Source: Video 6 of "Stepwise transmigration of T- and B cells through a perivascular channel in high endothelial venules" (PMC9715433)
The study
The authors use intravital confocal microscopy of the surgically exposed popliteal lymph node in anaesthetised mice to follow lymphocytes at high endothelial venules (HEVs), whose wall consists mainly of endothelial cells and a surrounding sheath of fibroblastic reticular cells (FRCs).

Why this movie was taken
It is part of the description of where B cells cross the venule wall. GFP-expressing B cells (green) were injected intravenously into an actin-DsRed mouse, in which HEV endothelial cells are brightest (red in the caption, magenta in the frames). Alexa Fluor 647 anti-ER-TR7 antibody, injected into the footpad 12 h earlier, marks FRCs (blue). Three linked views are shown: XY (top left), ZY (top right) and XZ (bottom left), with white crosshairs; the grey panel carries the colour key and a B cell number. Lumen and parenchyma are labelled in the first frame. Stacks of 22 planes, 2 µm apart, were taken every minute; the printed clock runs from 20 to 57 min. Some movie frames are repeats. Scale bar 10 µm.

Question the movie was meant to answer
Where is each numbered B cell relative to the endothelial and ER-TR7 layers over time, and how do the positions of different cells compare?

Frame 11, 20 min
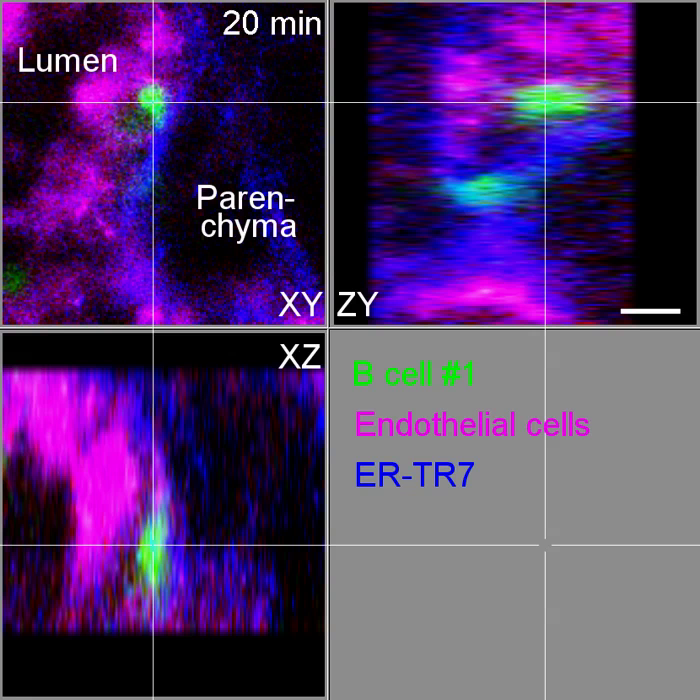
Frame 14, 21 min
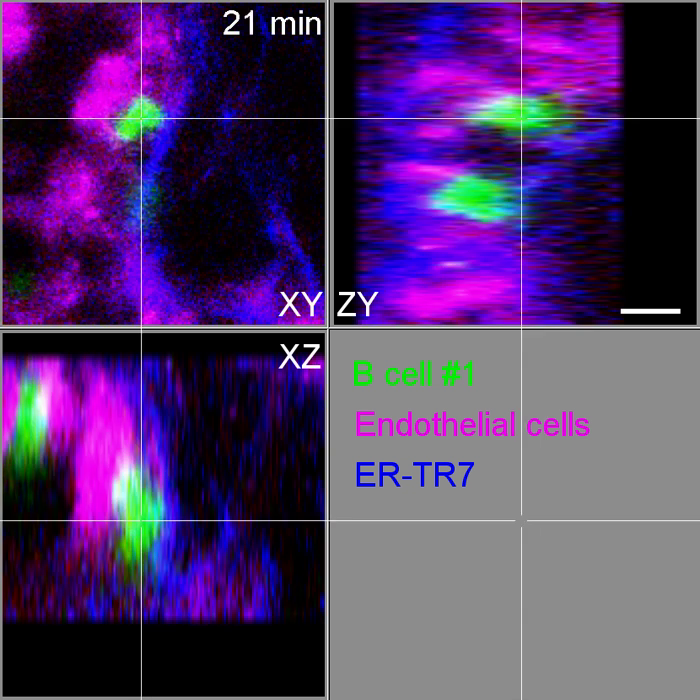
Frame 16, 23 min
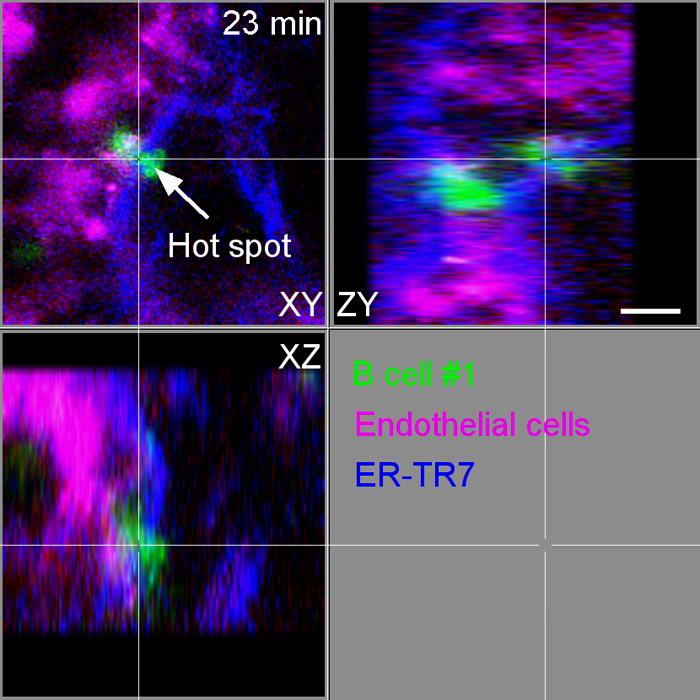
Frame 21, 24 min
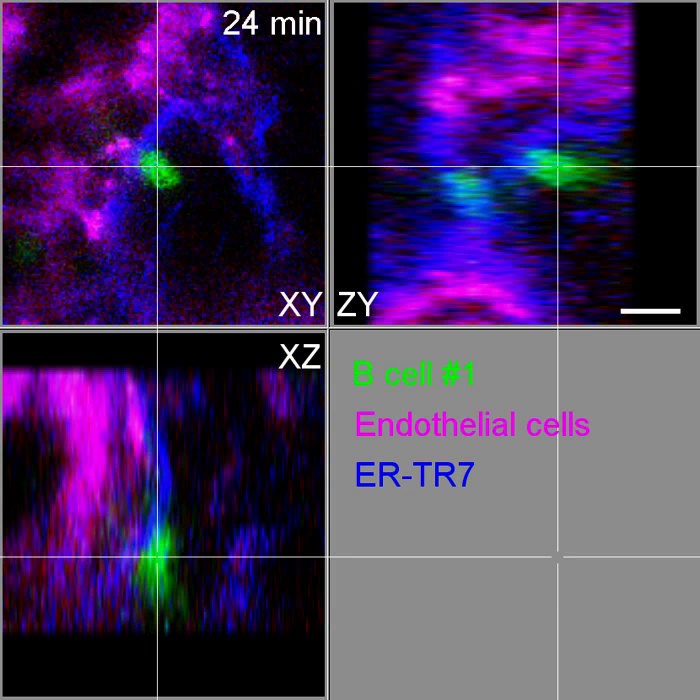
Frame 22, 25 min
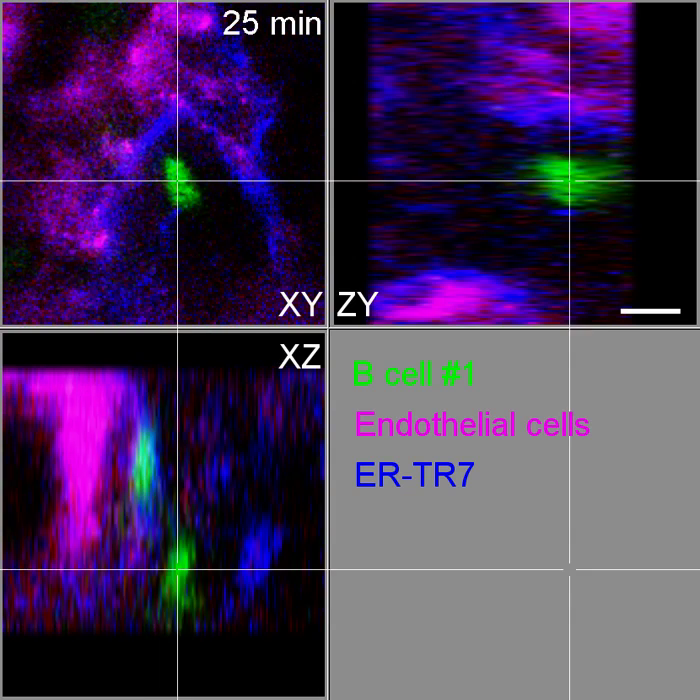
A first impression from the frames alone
Three B cells from different starting points leave the venule through the same small spot in the FRC sheath over about 30 min. Each numbered cell starts between DsRed-bright endothelium and ER-TR7, moves several micrometres along the wall, and passes the ER-TR7 layer at nearly the same place (about 1 µm apart in the image plane and 2 µm in depth after allowing for wall shift, per the notes). They approach from different depths and from opposite directions along the vessel. Other parts of the imaged sheath were not used by these cells. Inference: the sheath may contain discrete, long-lived or reopening exits that set where B cells enter parenchyma, separately from where they cross endothelium. The authors chose and labelled these cells, so the sample is biased.

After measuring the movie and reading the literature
B cells leave a vein through shared exits
Three of three labelled B cells left a lymph-node vein through the same roughly cell-sized patch of its outer sheath over 30 minutes, which is exactly what the authors made the movie to show and already report.

Lymphocytes entering a lymph node cross the endothelium of a high endothelial venule and then a sheath of fibroblastic reticular cells. The first reader noticed B cells leaving through one small part of that sheath. In this movie 3 of 3 labelled cells do so, and showing this is the movie's stated purpose: its opening card reads 'Hot Spot of B Cell Trans-FRC Migration'.

The decisive test, comparing every exit with randomised exits over the sheath, cannot be run, because only selected cells in cropped slices are shown. What can be measured is how closely the three exits agree. After aligning the wall, they lie about 0.8-1.5 um apart in the image plane, and the alignment recovers an injected shift. Depth counts against the precise claim: #2 and #3 agree to 0-1.4 um, but #1 is 2-5 um shallower depending on masking, and cells are stretched to 9-18 um in z. The exits agree within about a cell diameter, not within 2 um. #3 does approach from the opposite y side, but #2 and #3 both descend from the shallow side and #1 starts near the exit depth.

Three other movies, again chosen by the authors, show serial exits at one sheath site. In a uniform-exit simulation on an assumed tube, triples within 8 um arise in 1-3% of runs and pairs in 30-51%. One triple chosen from ten mice is therefore suggestive, not decisive, and two-cell sites, also marked as hot spots in Fig 3E, carry little weight alone. Endogenous cells using one sheath site eight times are the stronger evidence.

Whether the sheath site is independent of the endothelial entry site cannot be judged here. I tried to place this exit next to the entry site of Video 5, but flipped control images matched as well or better, so I withdraw that as evidence. Whether an opening persists or reopens, and what makes it, is not visible.

The source paper reports the finding fully. Fig 3D shows these same cells; Fig 3E-G maps and counts sites; Fig 4 shows sharing by T and B cells; Fig 5 links sites to dendritic cells; Fig S9 covers endogenous cells. The discussion treats endothelial and sheath hot spots separately. A two-step hotspot scheme was already published for neutrophils. The observation stands with softer depth and approach claims; the interpretation is partly supported here, and already in print.

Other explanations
1. Shared route or wall geometry (about 20%): cells funnelled along one stretch leave together without a special exit. For: #2 and #3 descend from the same side. Against: #3 arrives from the opposite y side.
2. Chance plus selection (about 10%). Simulation of uniform exits on an assumed 25 um-radius tube with 17 B cells: any triple within 8 um 0.011-0.030, within 4 um 0-0.001; any pair within 8 um 0.30-0.51. Given depth differences up to 5 um, 8 um is the fair radius. With a choice among 10 mice a 1-3% triple is less surprising. Pairs, also marked as hot spots in Fig 3E, are weak evidence alone.
3. Registration or crosshair artefact (about 5%): XY passes the injected-shift control; depth is weak. No version separates the cells by more than a cell diameter.
4. Follow-the-leader: #2 follows #1 by 6 min, but #3 comes 24 min after #2; weak for #3, not separately tested.
5. ER-TR7 antibody effect: Fig S3 finds no difference in transmigration measures for T cells but faster parenchymal T cells; B cells and hot spots are not tested there.

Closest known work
PMC9715433 (source, opened): same cells and same claim, with counts, T/B sharing and endogenous cells. Nothing in the claim is left as new; only my distances, the chance estimate and the depth caveat are added. PMC6456621 (opened): neutrophils in inflamed venules use hotspot I at endothelium and hotspot II at basement membrane and pericyte sheath, three cells within 5 min; same two-step logic, different cell and vessel. PMC8487881 (review, opened): lymphocytes follow each other through 'exit ramps' in HEVs; no separate sheath step in the passages read. PMC3448630 (abstract only): neutrophils use low-expression matrix regions and pericyte gaps.

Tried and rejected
V5-V6 as one venule by registration: true-orientation NCC 0.57-0.63 with consistent shifts, but flipped controls reach 0.74, so rejected as proof. Line-of-voxel matching also failed: self-control did not return the true line and mismatched clocks scored as high. V5-V6 solutions at 26-29 min are unstable. Unmasked wall registration put #1 about 5 um from the others in depth; strict masking reduced this, lighter masking brought it back, so both are reported. Unwindowed XY green centroids at frames 16, 30 and 45 caught arrow, text or neighbours. Simple stack-edge threshold failed. Following V5-numbered cells into V6: not possible across missing minutes.

